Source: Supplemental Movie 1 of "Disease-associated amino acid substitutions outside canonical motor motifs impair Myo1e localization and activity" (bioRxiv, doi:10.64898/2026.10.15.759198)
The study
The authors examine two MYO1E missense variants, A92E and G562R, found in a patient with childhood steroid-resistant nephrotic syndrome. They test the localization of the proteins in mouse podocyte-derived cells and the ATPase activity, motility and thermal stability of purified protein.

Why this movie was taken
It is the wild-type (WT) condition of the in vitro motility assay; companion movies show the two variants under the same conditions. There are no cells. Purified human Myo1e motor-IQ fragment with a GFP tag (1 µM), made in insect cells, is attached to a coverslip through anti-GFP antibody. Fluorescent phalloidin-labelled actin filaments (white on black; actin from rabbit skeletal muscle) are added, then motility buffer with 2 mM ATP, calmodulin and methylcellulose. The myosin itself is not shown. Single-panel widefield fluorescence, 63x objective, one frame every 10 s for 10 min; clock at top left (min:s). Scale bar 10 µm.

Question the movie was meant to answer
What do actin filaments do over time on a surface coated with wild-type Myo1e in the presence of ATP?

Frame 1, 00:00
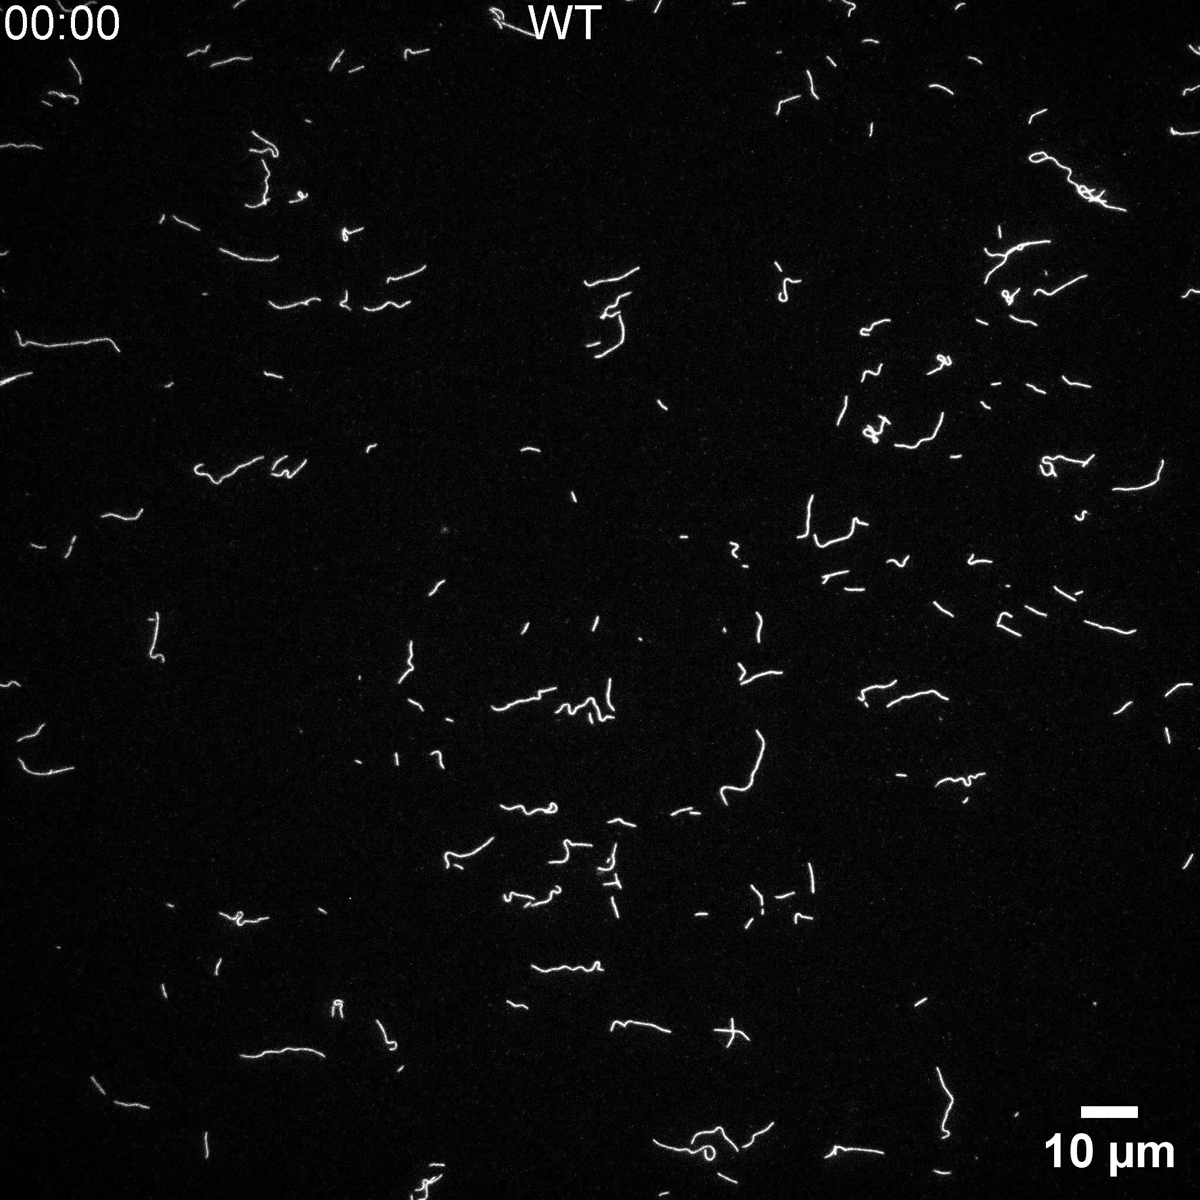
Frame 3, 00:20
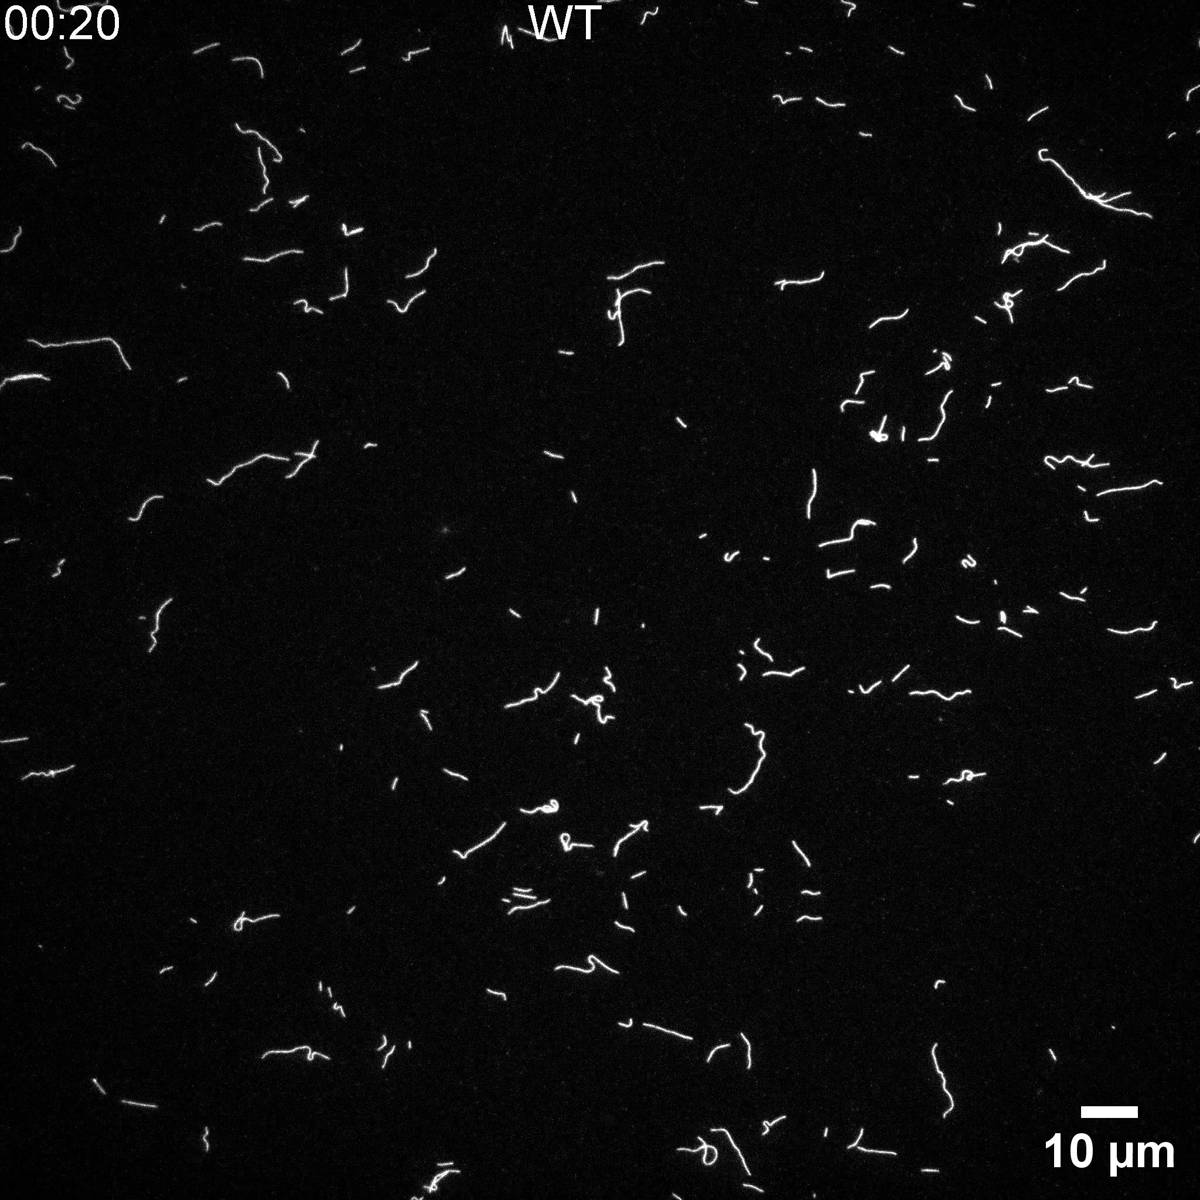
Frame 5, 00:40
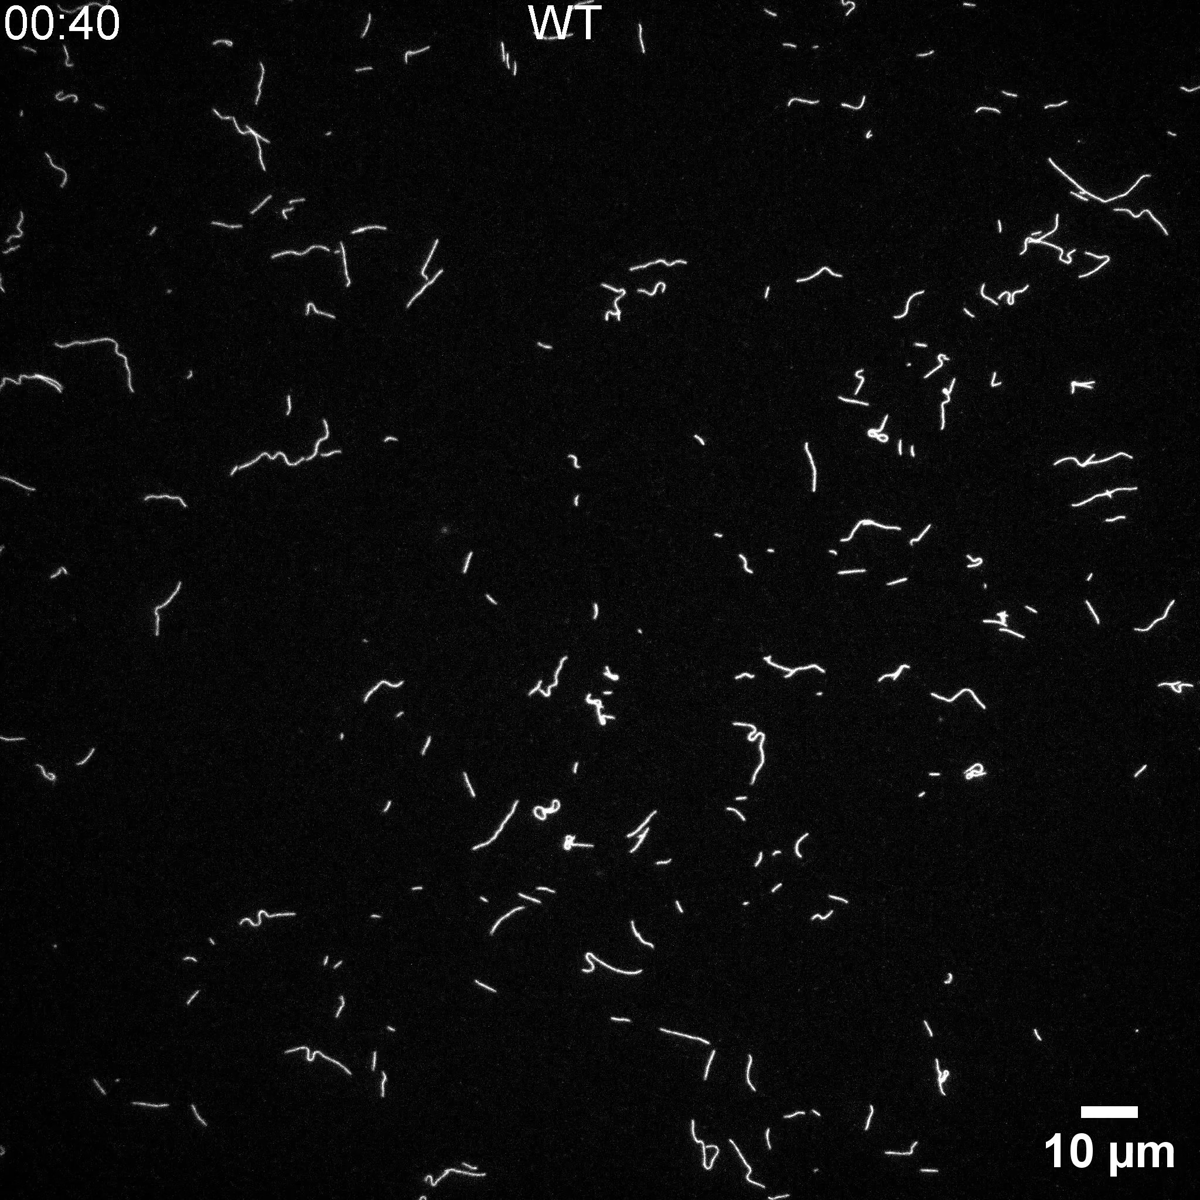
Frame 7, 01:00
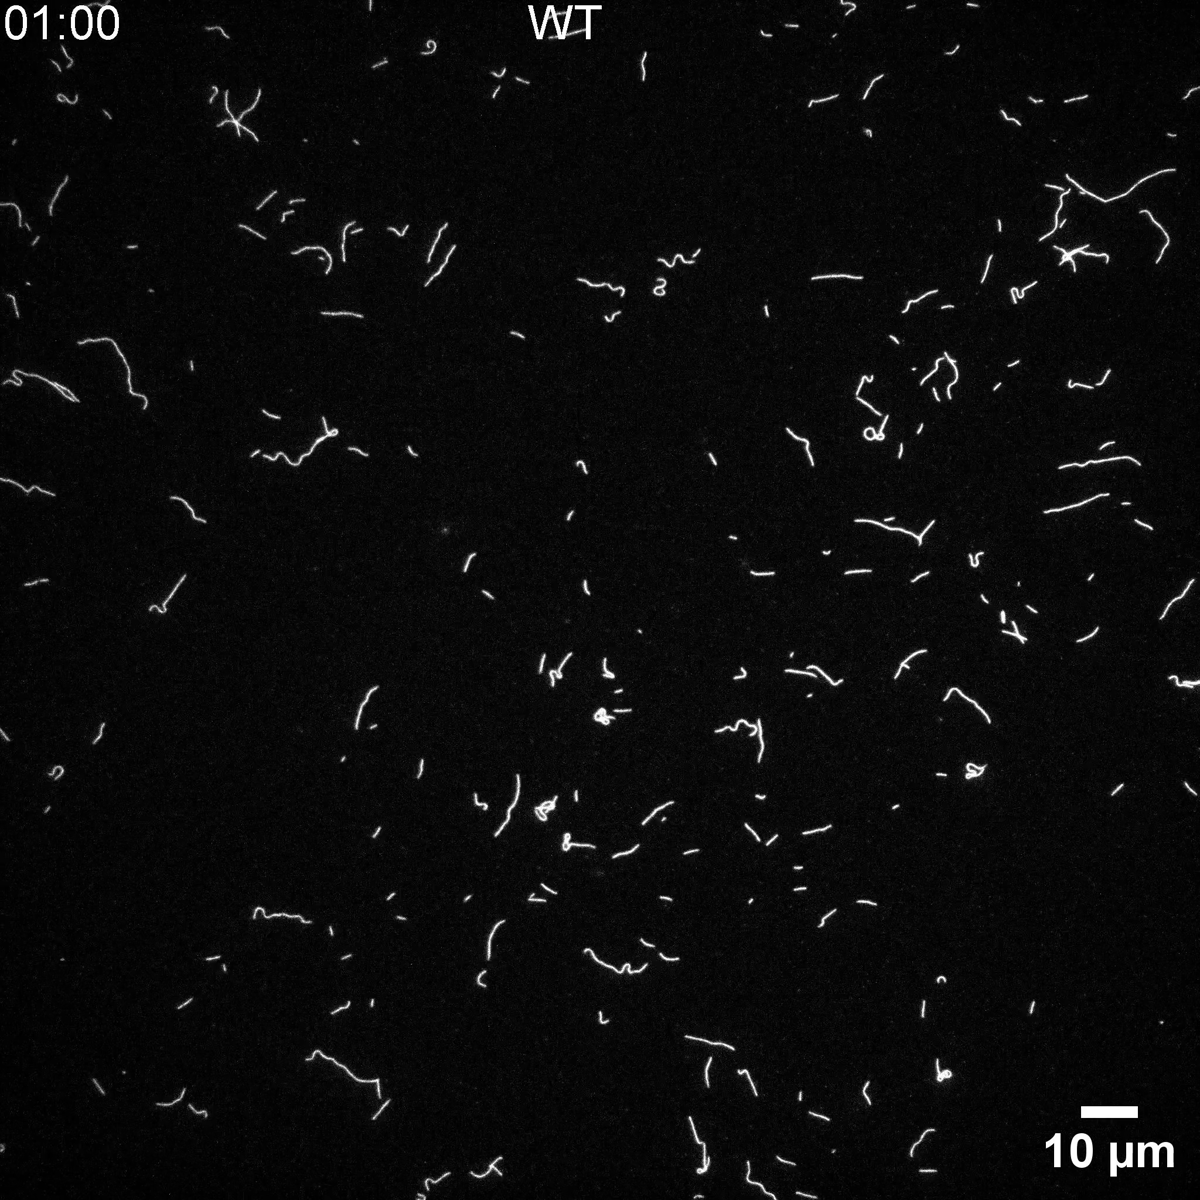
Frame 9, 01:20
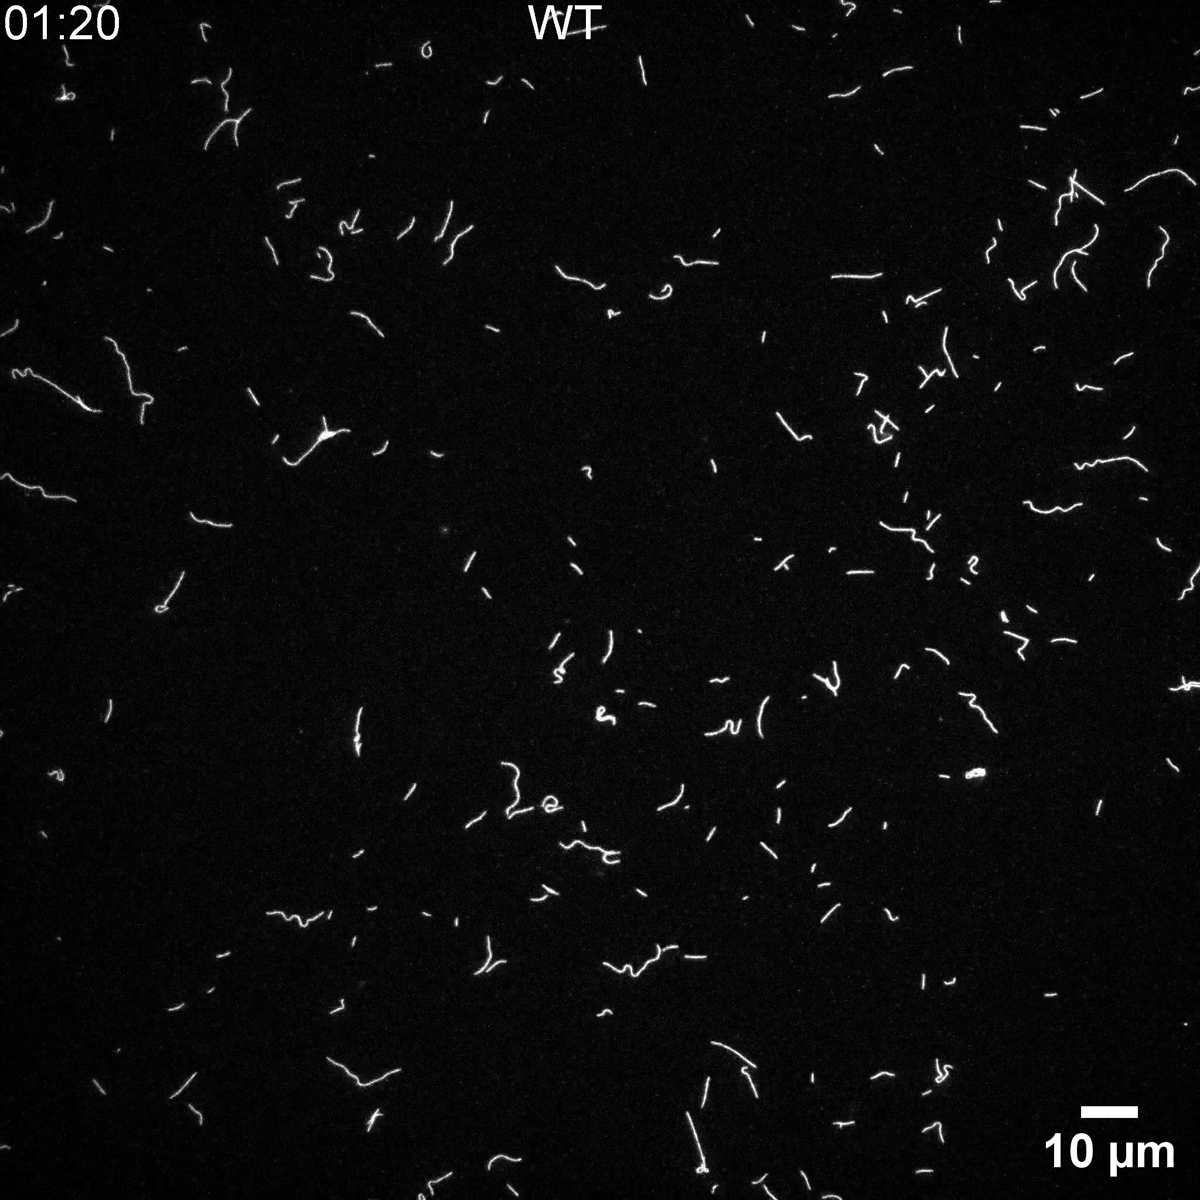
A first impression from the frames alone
One site hosts a coil that closes and reopens repeatedly for ten minutes. A filament at nearly one position (within about 1 µm by eye) is a figure-eight early on, an open loop near 02:00, closed at 02:20-03:00, open and wavy at 03:40, closed at 04:00-04:30, open at 05:20, closed at 05:40, a simple ring at 06:30, S-like at 08:10, closed again at 08:30-09:20 and open at 10:00. That suggests repeated cycling, probably on a scale of about one to two minutes. End-pinned filaments driven by surface motors are known to spiral or beat in other gliding assays. Here a low-speed class I motor may sustain a very slow oscillator, with motor thrust, actin stiffness and a pivoting anchor setting the period. The site could also serially capture different filaments.

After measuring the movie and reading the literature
A stuck actin filament sheds bends for minutes
One long actin filament, stuck at one end on a myosin-1e-coated surface, keeps coiling and uncoiling for ten minutes as motors push it into its stuck end and the bends travel out to its free tail; a regular beat was tested for and not established.

The tests that would show a beat came out against it or undecided: end-to-end distance has no period (p = 0.79), and simulated bends formed at memoryless times match the curvature pattern about 39% of the time. What follows is what remains.

A long actin filament sits at one spot of the wild-type Myo1e movie for ten minutes and repeatedly knots up and opens out. The listed states are in the pixels, with little drift and no repeated frames.

It is most likely one filament. Fluorescence converted to length is nearly constant except when another filament touches it or part is missing near 1:50; fitted centre-lines vary by about 5% in 42 frames. From 2:00 to 9:00 I see one filament with one anchor. An exchange during the contact at 1:00-1:50 is unlikely but not excluded.

It is pushed into its stuck end. In 7 of 7 clear frame pairs the new tail end lies on the old track, and in 5 the old end was vacated. The tail slides about 0.17 µm/s, against 0.23 µm/s for free rods. Across the field the same test gives 211 withdrawals and 23 advances, with 279 of 524 pairs undecided; 34 of 38 sites lean the same way. Freely gliding filaments give their expected signature in 2472 of 2575 pairs, so the test works. In the one filament traced, bends of both signs start behind the anchor and travel to the tail. Closing and reopening is this train of bends. The anchor's nature and the filament's polarity are untested.

A clock is possible but not shown. Curvature at a fixed place anticorrelates at 30 s and correlates weakly at 60 s (+0.26; +0.18 with the best-fitting traces). Crossings make traces ambiguous: only 15 of 47 independent traces agreed.

In G562R almost nothing moves. In A92E the result is weak, 26 withdrawals to 16 advances, with one filament seen to wave and slow to a near stop. The A92E test is underpowered, so I claim the behaviour for wild type only and no scaling with speed.

The source paper reports gliding speeds only. Spiralling and beating of pinned filaments on motor beds are known and simulated for actin on myosin, and clamped microtubules on dynein show travelling waves. Only the slow class I motor is left as new. A deliberate anchor, 1 s frames and sparse filaments would decide whether there is a beat.

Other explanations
1. Irregular buckling with no clock. For: p = 0.39 and 0.35 against advected random bends; no period in end-to-end distance or image recurrence. Against: frames 37-61 look regular (-0.62 at 30 s, +0.40 at 60 s), but that is 2-3 cycles picked after the fact; frames 13-36 reach only +0.22. Likelihood 0.75.
2. Serial capture of different filaments. For: contacts at f1, f7-11, f56-57 and lost ink at f12. Against: similar ink before and after, same tip, continuous tail motion f13-55. Likelihood 0.07, nearly all as an exchange in f7-12.
3. Anchored at the trailing end. Against: the free end would advance onto new ground; seen in 0 of 7 pairs here, and 23 against 211 field-wide. Likelihood under 0.03.
4. Passive coiling in methylcellulose. Against: one-way sliding near gliding speed; both ends still in 1662 of 1936 G562R pairs. Likelihood under 0.02.
5. Imaging artefact. Field shift is small, and no frames are repeated; saturation is up to 8% of filament pixels, in early frames only.

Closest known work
Nearest: PMC12056559 (opened; 2025): simulated actin filament pinned at one end on a myosin bed, with fluctuation, rotation and beating regimes; beating when stalled motors near the pin clamp it. Same: geometry, buckling at the pin, reversals. Differs: simulation, motors at 0.5-2 µm/s, not myosin-1. It states that pinning by defects or inactive motors, with spiralling, swirling and beating, is already known (Bourdieu 1995, Sekimoto 1995; not opened).
PMC11483626 (opened; 2024): clamped microtubules on dynein, self-crossing loops, travelling curvature waves, few-millihertz periods, 10 s frames. Differs: microtubules, dynein, deliberate clamp.
PMC10374968 (opened): myo1D turns gliding actin counterclockwise, myo1C does not; no pinning.
Tried, not in the open collection: PMC10912927, PMC1282154, PMC7211483, PMC5721157.
Left as new: only the motor (Myo1e, class I) and its slow speed. My searches found no such case, but cover titles and abstracts of open papers only.

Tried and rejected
- Skeleton length: drops to about 6 µm when loops merge; replaced by ink and fitted centre-lines.
- Row permutation as null for periodicity: 0 of 500, but it destroys all time correlation; advected-bend nulls (p = 0.39, 0.35) are the fair ones.
- Independent random-start traces: 15 of 47 agreed, too few for a period.
- Slower coil turnover in A92E: image decorrelation was dominated by neighbours, fading and shared trends (G562R sites also decay at mask overlap 0.77-0.84), so no scaling with speed is claimed.
- A92E withdrawal test: 26 to 16. At 103 nm/s a filament slides about 5.7 px per frame, below my 6 px cut, so the test is underpowered there; it does not support the claim.
- My rod tracker found 2% of A92E tracks above 0.05 µm/s against 57% in WT; not checked by hand, not used for speed.
- Not possible here: 1 s frames, two-colour identity, motor density or ATP series.

